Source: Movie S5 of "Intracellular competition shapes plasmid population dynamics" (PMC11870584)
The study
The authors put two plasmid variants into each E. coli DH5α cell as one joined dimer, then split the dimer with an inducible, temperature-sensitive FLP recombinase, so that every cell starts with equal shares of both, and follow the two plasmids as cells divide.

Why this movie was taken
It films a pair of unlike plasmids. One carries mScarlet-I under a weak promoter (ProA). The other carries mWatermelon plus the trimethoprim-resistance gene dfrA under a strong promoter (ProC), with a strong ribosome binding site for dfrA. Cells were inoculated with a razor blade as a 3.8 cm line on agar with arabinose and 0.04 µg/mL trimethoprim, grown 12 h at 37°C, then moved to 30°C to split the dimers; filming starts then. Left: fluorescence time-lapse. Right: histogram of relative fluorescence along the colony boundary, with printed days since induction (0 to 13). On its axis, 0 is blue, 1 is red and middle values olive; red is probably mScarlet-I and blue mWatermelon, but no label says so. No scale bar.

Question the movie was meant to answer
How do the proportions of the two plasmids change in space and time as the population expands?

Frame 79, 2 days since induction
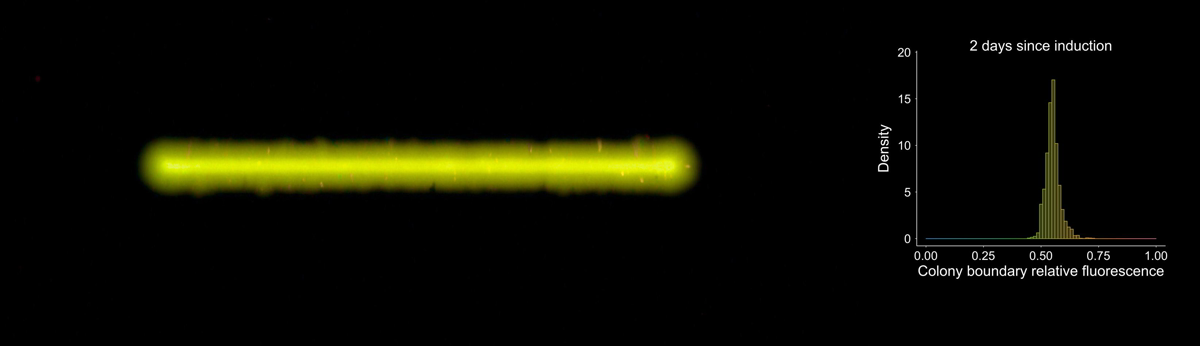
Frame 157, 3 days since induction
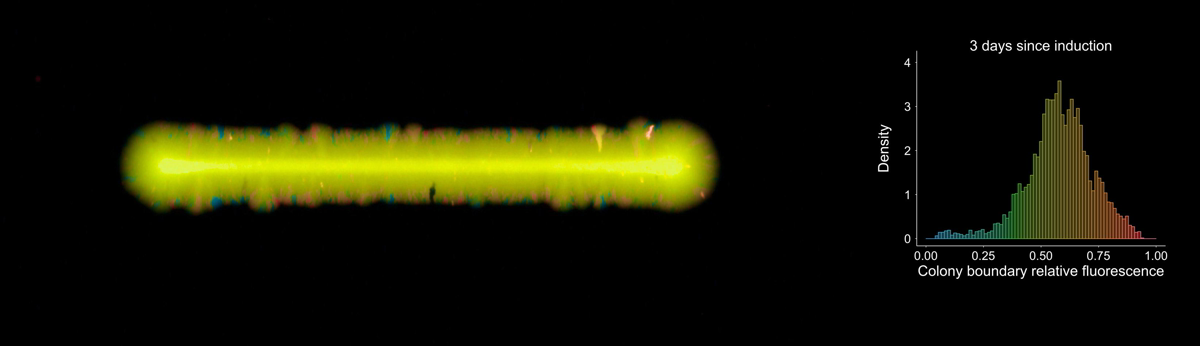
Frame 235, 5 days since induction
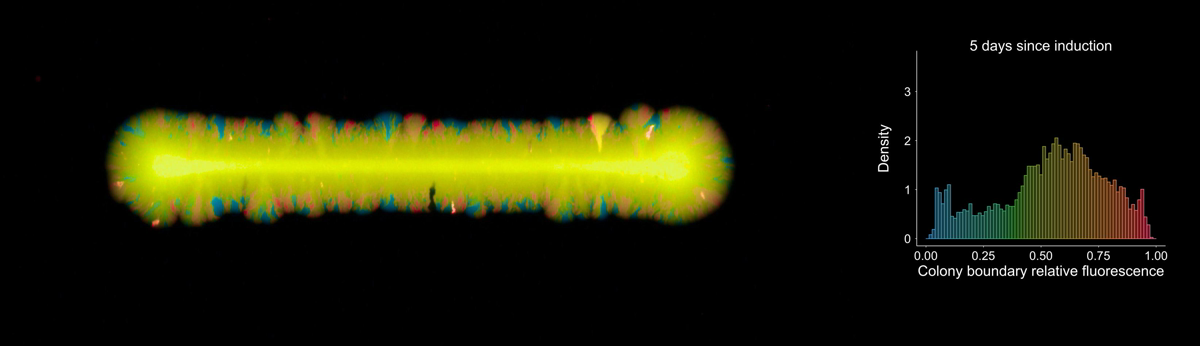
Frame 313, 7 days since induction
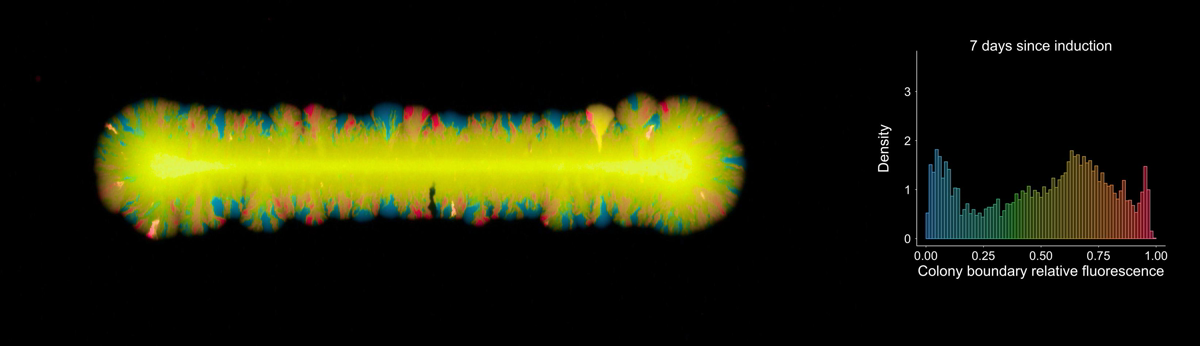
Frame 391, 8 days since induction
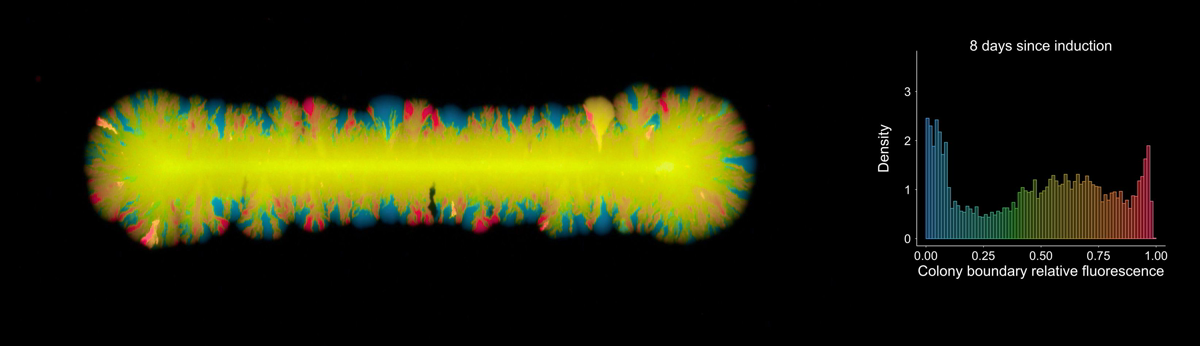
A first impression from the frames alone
An unusually bright lineage stays mixed for 13 days, possibly because a raised plasmid copy number slows sorting. Seen: a streak brighter than its surroundings appears by about frame 53, opens into a fan and bulges past the front. It keeps an almost uniform mixed hue while neighbours break into sectors. Its one nearly pure mScarlet-I sector, along its left side, also looks brighter than most mScarlet-I sectors. Known: with random replication and partitioning, more plasmid copies per cell mean slower loss of either type. Inference: one heritable change, such as a copy-number-up mutation in the host or plasmid, could explain both the brightness and the delayed sorting. A dimer that stayed joined through FLP failure, or that FLP re-formed, would explain the mixing, and would explain the brightness only if copy number also changed. The early mScarlet-I sector argues against a fully locked dimer, unless that sector is a neighbouring clone.

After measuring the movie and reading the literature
A bright clone that barely sorts its plasmids
In one spreading bacterial colony, a single clone glows about 1.3 to 1.5 times brighter than matched neighbours and keeps almost the same plasmid mix for about ten days while the rest of the edge sorts into single-plasmid patches; why it does so was not tested.

What cannot be decided comes first. The cause of this clone's behaviour is untested: there is no plasmid gel, sequence, copy-number measure or restreak, and it is one clone in one colony.

Each cell starts with equal shares of two plasmids. As the front advances, random partitioning gives cells with only one. One clone of the upper right flank hardly does this. A three-pixel streak is visible by frames 41-53, is brighter than its flanks by frame 89, and opens into a sharp-edged fan. Against rim pixels of equal depth and ratio its displayed brightness is 1.3-1.5 times higher. Its core ratio stays at 0.51-0.55 from frame 157 to 619. At frame 619 none of its front pixels are homoplasmic, against 62% in the ordinary bulge beside it; its variance index is 0.0126 against 0.417. Of 319-583 heteroplasmic windows of the same width, 0 match it at frames 235-547 and 2 at 619. The bulge is not special, since the ordinary one goes further.

Some measurements cut the other way. The core window leaves out the mScarlet-I-rich sector, which is bright and lies inside the clone's margin, so the clone probably sorted once. Fan variance rises late, and an arc-based test no longer singles it out at frames 547-619.

The reader's single cause, raised copy number, would have to slow sorting about 50-400 times if sorting time scales with copy number, far more than the brightness suggests. That scaling is an assumption. I looked for the two traits apart. In Movie S1, one sector of ordinary brightness near 0.29 appears not to sort, though its time course was measured in a ratio-limited mask. Five other bright clones in the main movie all have wider ratio ranges, but they are narrow, and in one the near-pure share fell from 38% to 9%. The separation is therefore suggestive, not shown.

A joined plasmid is my best guess, about 0.4. The paper says FLP re-forms dimers and that dimers out-replicate monomers once FLP is off. A founder that also held mScarlet-I monomers or homodimers could give the red sector. Against it, multimers keep the number of origins (PMC12012879), so brightness needs another cause.

The parts of the paper I read do not discuss such clones. Figs 4J and S6, which show this type of experiment, contain bright streaks without comment. What is new is only the sight of this clone. Gels, sequencing and copy-number qPCR of fan, red sector and rim would decide.

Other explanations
1. Copy-number-up as the single cause (the first reader's main idea): about 0.2. For: both colours and the red sector are bright, so sorting and brightness coexist in this clone. Against: if sorting time scales with copy number, F at frames 313-619 implies roughly 50-400 times slower sorting, against a 1.3-1.5-fold displayed rise. That scaling, and display linearity, are assumptions; F in one clone is a rough proxy.
2. Raised copy number or expression for brightness plus a separate lock: about 0.15. Fits all data but needs two events.
3. Both plasmids integrated in the chromosome, or a host change in partition: about 0.08. Fixed ratio fits; brightness does not follow.
4. Ordinary clone that escaped sorting by chance: about 0.07. At most 2 of 319-583 windows match, but the fan was chosen by eye as the extreme.
5. Thicker layer for the brightness with slow ordinary sorting: about 0.07. Thickness cannot be excluded for brightness; it would not hold the ratio.
6. Imaging artefact, saturation or splice: about 0.03. The clone grows continuously with fixed margins.
Other bright clones do not settle 1 versus lock. All 5 others measured at frame 619 (Q 1.30-1.53) have wide ratio ranges (p10-p90 widths 0.20-0.33; fan 0.06), but they are narrow, so edge blur widens them. Only 3 of 5 have any near-homoplasmic pixels (8-15%), and in the low-left clone that share FELL from 38% at frame 313 to 9% at 619, which is not progressive sorting.

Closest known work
PMC11870584 (source, opened): reversible FLP dimerization and a heteroplasmy half-life of 16 h or 22 divisions in the same system; no clone that stays unsorted. PMC12012879 (opened by keyword, nearest other paper): multimers keep the number of origins, and transforming multimers into JM109 gives strains with no single-copy plasmid; same stable multimeric state in a cloning strain, without two-coloured heteromultimers, sectors or FLP. What is left as new: only the sight of one bright clone keeping a near-constant two-plasmid mix in an expanding colony; the mechanism is not shown. PMC11799102, PMC9526072, PMC10399855, PMC9720003 (openings only, not opened): loss of plasmid heterozygosity and the role of copy number, no such clones. PMC5785507 (opening only): spontaneous copy-up mutations in pSC101, a different origin. PMC11903035 (opening only): folA duplication under trimethoprim, chromosomal.

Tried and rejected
Splice, saturation or drift: rejected. Bulging as a sign of special fitness: rejected, the ordinary bulge goes further. Perimeter-arc spread: supports the fan at frames 235-391, not at 547-619, where pooled homoplasmic windows also have low spread; replaced by a test limited to heteroplasmic windows. 'Other bright clones clearly sort, so the traits dissociate both ways': withdrawn, because the clones are narrow and the low-left clone went the wrong way. Fixed multimer ratios in the other bright clones (medians 0.63-0.68 and 0.30-0.37 at 619): not claimed, since ranges are wide and ratios change with age. Bright clusters at x 425-438 and 281-291 in the outlier map: not counted as clones; the first flank the dark patch and its depth artefact, the second are weak.

